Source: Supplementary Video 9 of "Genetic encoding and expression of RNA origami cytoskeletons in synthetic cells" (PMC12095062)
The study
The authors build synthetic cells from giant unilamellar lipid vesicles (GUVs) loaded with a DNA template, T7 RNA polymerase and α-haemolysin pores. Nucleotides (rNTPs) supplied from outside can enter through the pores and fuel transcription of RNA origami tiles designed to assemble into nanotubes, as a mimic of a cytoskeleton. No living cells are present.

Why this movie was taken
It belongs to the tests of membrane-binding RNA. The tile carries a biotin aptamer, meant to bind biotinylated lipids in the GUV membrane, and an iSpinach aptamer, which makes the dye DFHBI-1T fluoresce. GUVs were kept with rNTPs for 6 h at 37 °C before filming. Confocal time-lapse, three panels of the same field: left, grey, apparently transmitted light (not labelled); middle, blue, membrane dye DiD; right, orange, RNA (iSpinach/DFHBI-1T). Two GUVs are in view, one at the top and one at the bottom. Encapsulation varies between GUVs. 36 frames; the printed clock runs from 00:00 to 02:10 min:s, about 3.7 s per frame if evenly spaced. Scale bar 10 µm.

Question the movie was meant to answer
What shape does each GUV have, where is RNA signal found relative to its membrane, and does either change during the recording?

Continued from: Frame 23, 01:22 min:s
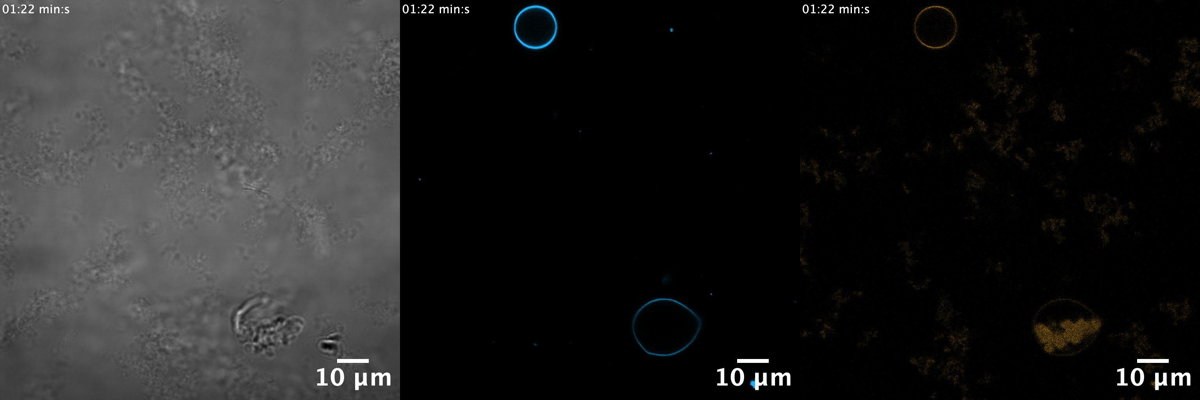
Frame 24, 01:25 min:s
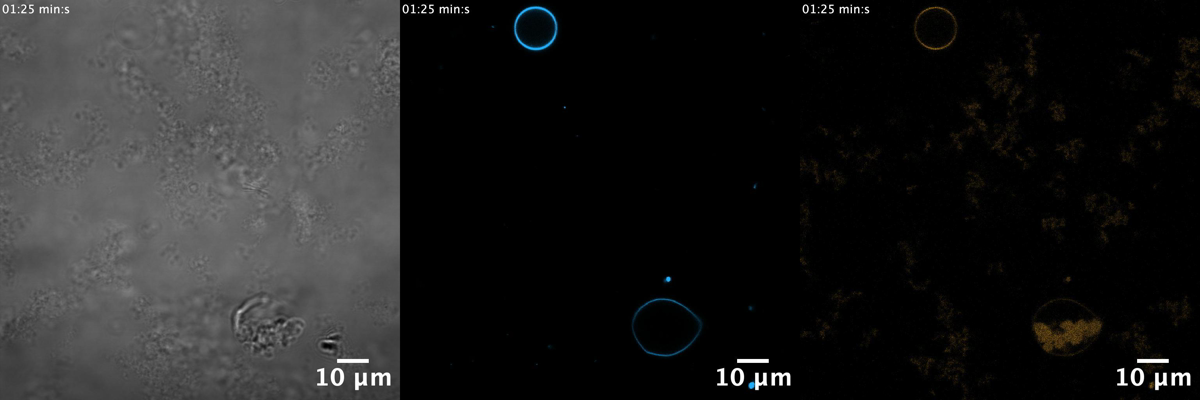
The lower synthetic cell swings further back in these three to four seconds. Its blunt point moves about 0.8 µm, a rotation of roughly 4°, and the RNA mass behind it turns through a similar angle while the centre of the vesicle hardly moves. The corner keeps its shape as it changes direction, which adds to the evidence for a stable internal scaffold and argues against an anchor holding the point from outside. The upper vesicle stays round and shifts by less than half a micrometre.

The lipid particle above the lower vesicle brightens sharply in DiD less than about 1 µm from where it dimmed, still about 6 µm from the membrane, so it had left focus rather than fused. Its RNA-channel spot returns with it, as carried RNA, dye in lipid or bleed-through would all predict. Its small sideways travel suggests slow diffusion or perhaps loose confinement.

In transmitted light, a pale blurred body beside an outside granular clump now overlies the clump's upper part, roughly 11 µm away if it is the same body. The clump and needle-like bundle stay put, so fluid at another height probably carries the body past fixed material.

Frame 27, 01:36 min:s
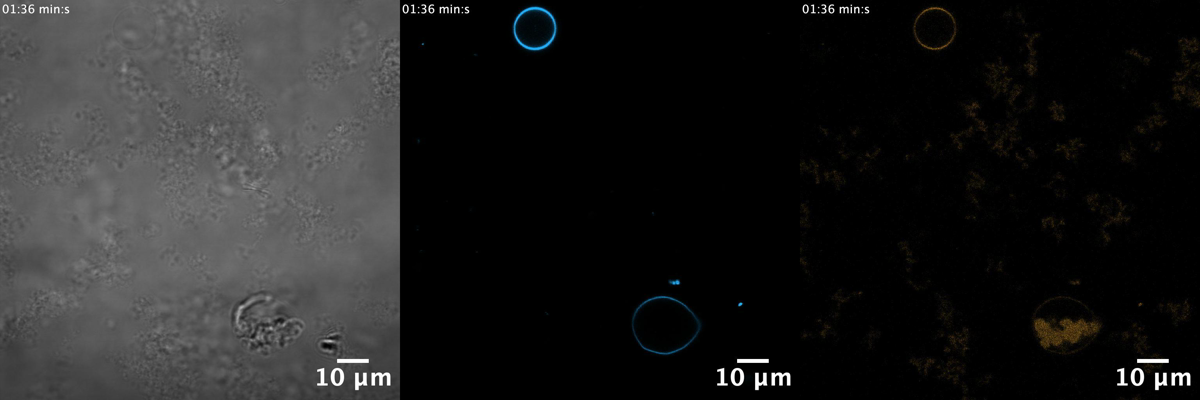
The lower synthetic cell completes its return swing in these 11 seconds. It rotates back by about 4°, ending close to its starting orientation, while its centre shifts by about 0.6 µm. The blunt point, the straight flanks and the RNA lumps all go with it, while the needle-like bundle and granular RNA clumps outside stay in place. This again fits a vesicle that moves as one body with a solid network inside, and argues against rigid attachment to that outside material, though loose adhesion remains possible. The upper vesicle stays round, its iSpinach ring unchanged.

The lipid particle above the lower vesicle fades in DiD for two successive frames, then brightens about 2 µm to the side. It has probably dipped out of focus and returned, still without joining the membrane, and its RNA-channel spot returns too.

In transmitted light, a pale blurred body near a granular clump moves roughly 25 µm along a steady direction, or a little over 2 µm per second, if it is one object. Slow flow at another height remains the likelier explanation.

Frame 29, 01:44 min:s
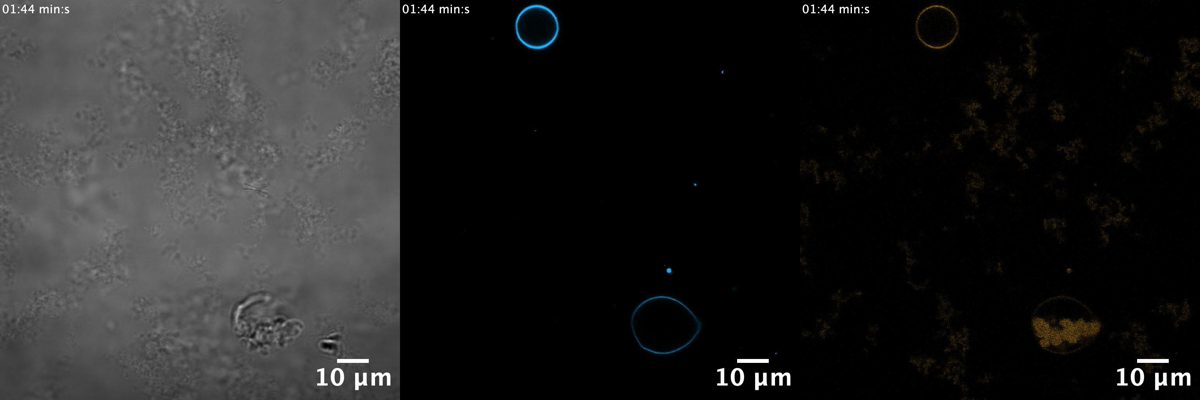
Neither synthetic cell remodels in these eight seconds. The lower vesicle keeps its blunt point and straighter flank, and the RNA lumps stay packed against the membrane, moving no more than earlier jitter. The upper vesicle shifts about 0.9 µm, in two small steps the same way, and stays round with its iSpinach ring unchanged. This suits a loosely held or free vesicle under even tension, while the lower one remains supported by its network, by adhesion or both.

The lipid particle above the lower vesicle dims in DiD, then brightens as a compact spot about 3 to 4 µm farther from the membrane. Its compact look now supports motion during scanning as the cause of its earlier streaks, and its retreat argues against a tether or fusion. Its RNA-channel spot again follows.

In transmitted light, a pale blurred body clears the upper end of a granular clump, which stays fixed, consistent with fluid motion at another height.

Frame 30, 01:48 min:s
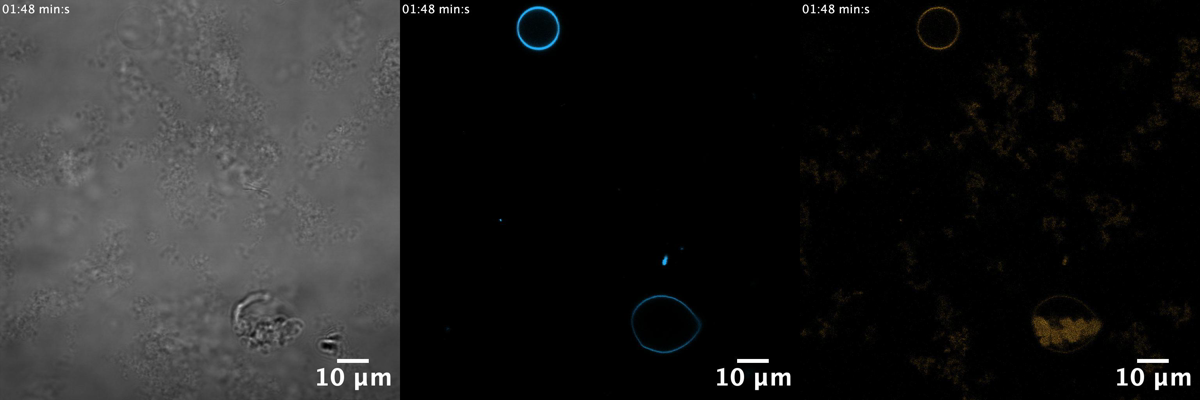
Neither synthetic cell remodels in these four seconds. The lower vesicle keeps its blunt point and straighter flank, with the RNA lumps still packed against the membrane, so its shape remains supported by the network, by adhesion or both. The upper vesicle stays round and shifts by about 0.6 µm, its iSpinach ring unchanged.

The lipid particle above the lower vesicle moves another 3 µm or so away and is now about 10 µm from the membrane. This second retreat weakens the earlier suggestion that it was loosely confined; free diffusion of a roughly micrometre-sized particle, perhaps helped by local flow, would cover this distance. It looks elongated again after appearing compact, which fits motion during scanning, and its RNA-channel spot follows it.

In transmitted light, a pale blurred body now overlies a granular clump, roughly 8 µm from its last place if it is the same one. The clump keeps its texture and position beneath it, so the body is probably passing at another height.

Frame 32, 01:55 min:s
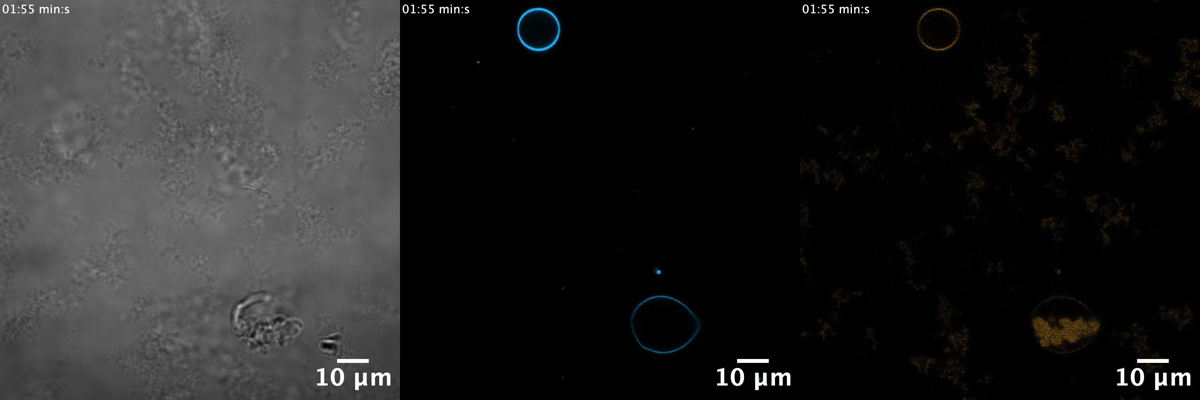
Neither synthetic cell remodels in these seven seconds. The lower vesicle tips by about 2° and comes back, slightly past its starting orientation at the extreme, and keeps its blunt point and the weaker corner opposite with the same RNA lumps against both. The shape has now lasted nearly two minutes through repeated turning, so support from the internal network fits best, with loose adhesion as possible help. The upper vesicle stays round and shifts by less than half a micrometre, its iSpinach ring unchanged.

The lipid particle above the lower vesicle reverses its retreat, moving about 1 µm and then 3 µm back, to roughly 7 µm from the membrane. This reversal suits random diffusion better than steady local flow, and nothing shows attraction to the vesicle. The particle shrinks and dims in DiD, probably as it leaves focus, and its RNA-channel spot weakens with it.

In transmitted light, the pale blurred body travels about 16 µm and largely clears the granular clump, which keeps its place and texture. This supports the earlier reading that the body was passing at another height rather than sticking to the RNA.

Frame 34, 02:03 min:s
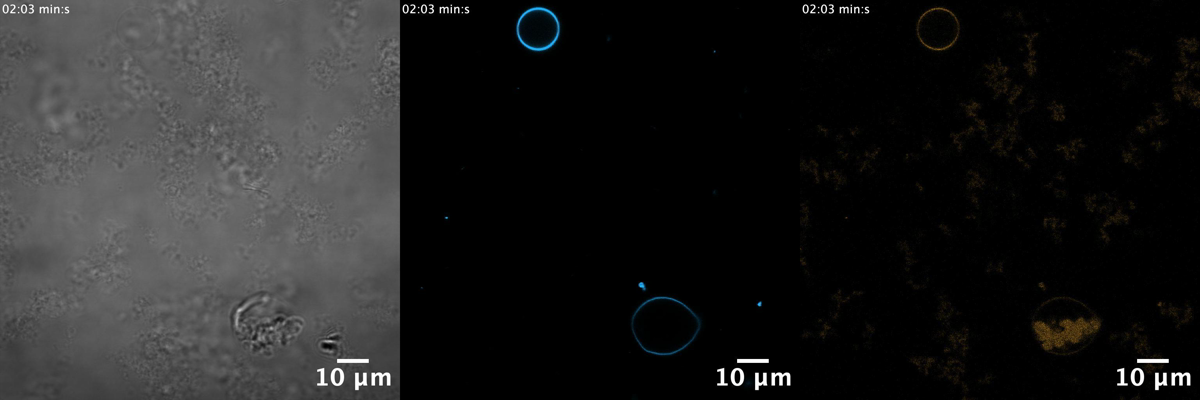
The lower synthetic cell turns again without changing shape. Over these eight seconds it rotates by about 5° in the same sense as its first swing, and its blunt point moves about 0.7 µm with the packed RNA lumps behind it, while the outside granular clumps stay in place. A second swing with membrane and RNA still in step fits a coupled solid network rocked by thermal motion, with loose adhesion as possible extra support. The upper vesicle stays round, its faint iSpinach ring unchanged.

The lipid particle above the lower vesicle moves about 4 to 5 µm, mostly sideways, then about 3 to 4 µm more toward it. It ends roughly 5 µm from the membrane, brighter in DiD, probably because it returned toward focus. This still looks like a random walk and does not show attraction. Its RNA-channel spot follows, and another bright particle coming into focus beyond the vesicle's tip also has a faint RNA counterpart, again as a lipid-linked source would give.

In transmitted light, a pale, lobed body drifts about 9 µm on the earlier heading while the granular clump beneath stays fixed, consistent with passage at another height.

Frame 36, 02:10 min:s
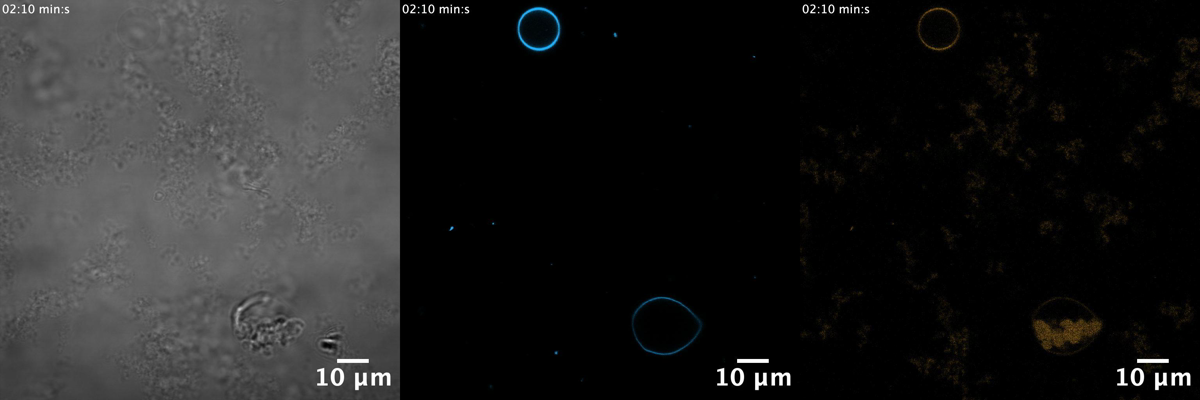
Neither synthetic cell remodels in these last seven seconds. The lower vesicle turns back by about 3°, ending within a couple of degrees of its starting orientation, and its point and the RNA behind it move together by about 0.7 µm. Two minutes of a fluid membrane staying non-round, with its corners always beside the same packed RNA lumps and turning with them, fits a solid network made during the earlier feeding and now holding the shape. An outside anchor at the point is hard to reconcile with the turning, although looser adhesion could help. The movie shows neither the shaping itself nor a tether. The upper vesicle, without RNA clumps, stays round, but differing lipid or tension could also separate the two.

The lipid particle above the lower vesicle fades and is lost about 5 µm from the membrane, with no bright DiD patch left there, so it probably left focus rather than fused. Another particle's RNA-channel spot moves with its DiD signal, in about the same proportion as in the upper vesicle's faint ring, so that ring need not be RNA. In transmitted light, a pale body drifts about 10 µm in a steady direction past fixed clumps, fitting flow at another height.

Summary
These synthetic cells are lipid vesicles designed to make their own skeleton. Nucleotides enter through α-haemolysin pores, T7 RNA polymerase transcribes the template, and the RNA should fold into tiles that join and bind biotinylated lipids. That assembly came before filming; the movie shows its outcome. At 00:00 the lower vesicle holds a dense, lumpy iSpinach-positive mass that spans its lumen, with the membrane drawn to a blunt point where the mass ends. The upper vesicle is round, with a faint RNA-channel ring and no lumenal clumps. Neither changes shape by 02:10, but the lower one rocks as a single body. Membrane and RNA rotate together by about 10° between 00:00 and 01:00 to 01:10, return by 01:36, pass slightly beyond at 01:51, swing about 5° again by 02:03 and end near their starting orientation, while the centre wanders by only about 1 µm. The upper vesicle drifts by roughly 1.7 µm and stays round. Lipid particles wander through the focal plane, and blurred bodies drift on one heading past fixed external RNA clumps. A corner that turns with the RNA points to a solid internal network supporting the membrane, although loose adhesion could contribute.

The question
The movie answers the descriptive question clearly for this focal plane, but the mechanism only partly. The upper vesicle is round, and its faint RNA-channel signal follows the membrane. The lower vesicle is non-round, about 21.5 by 18 µm, with a blunt point between two straight flanks and a weaker corner opposite. Its RNA touches the membrane at the point and along the opposite side, leaves a gap of a few micrometres along the lower flank, and is absent from the other half except for a faint ring. Apart from the rotation and a brief dimming at the tip near 01:10 to 01:14, probably tilt, neither shape nor RNA location changes. The faint rings keep roughly the same proportion to DiD as RNA-channel spots on loose lipid particles and fade where DiD fades, so bleed-through or dye in lipid probably makes most of them; they do not show aptamer binding. With no earlier frames or binding-deficient control here, RNA-driven deformation remains an inference. It agrees with related work in which DNA filaments linked to the membrane deformed deflated vesicles and kept them static, while unlinked ones left the membrane fluctuating (PMC9134502).

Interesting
1. The RNA forms a strut across one half of the lower vesicle rather than an even cortex, and the corners lie where it touches. It may have nucleated once, or been captured by the membrane early and grown there. The asymmetry and the shared rotation are clear in this plane; the cause is a guess. Three-dimensional imaging throughout transcription, with and without the biotin aptamer, would test it.

2. The vesicle without RNA clumps has the brighter DiD membrane. It may have extra bilayers, which could hinder pore insertion and nucleotide entry, or it may simply have received little template or polymerase. Confidence is low with two vesicles. Measuring lamellarity, pore transport and RNA yield across many vesicles would separate these.

3. RNA clumps lie outside both vesicles and stay put while other bodies drift past. Their presence is clear; burst vesicles, leaked machinery or unencapsulated template and polymerase could be the source. Adding external RNase or DNase before feeding would separate external synthesis from later release, and imaging in depth would test attachment to the glass.

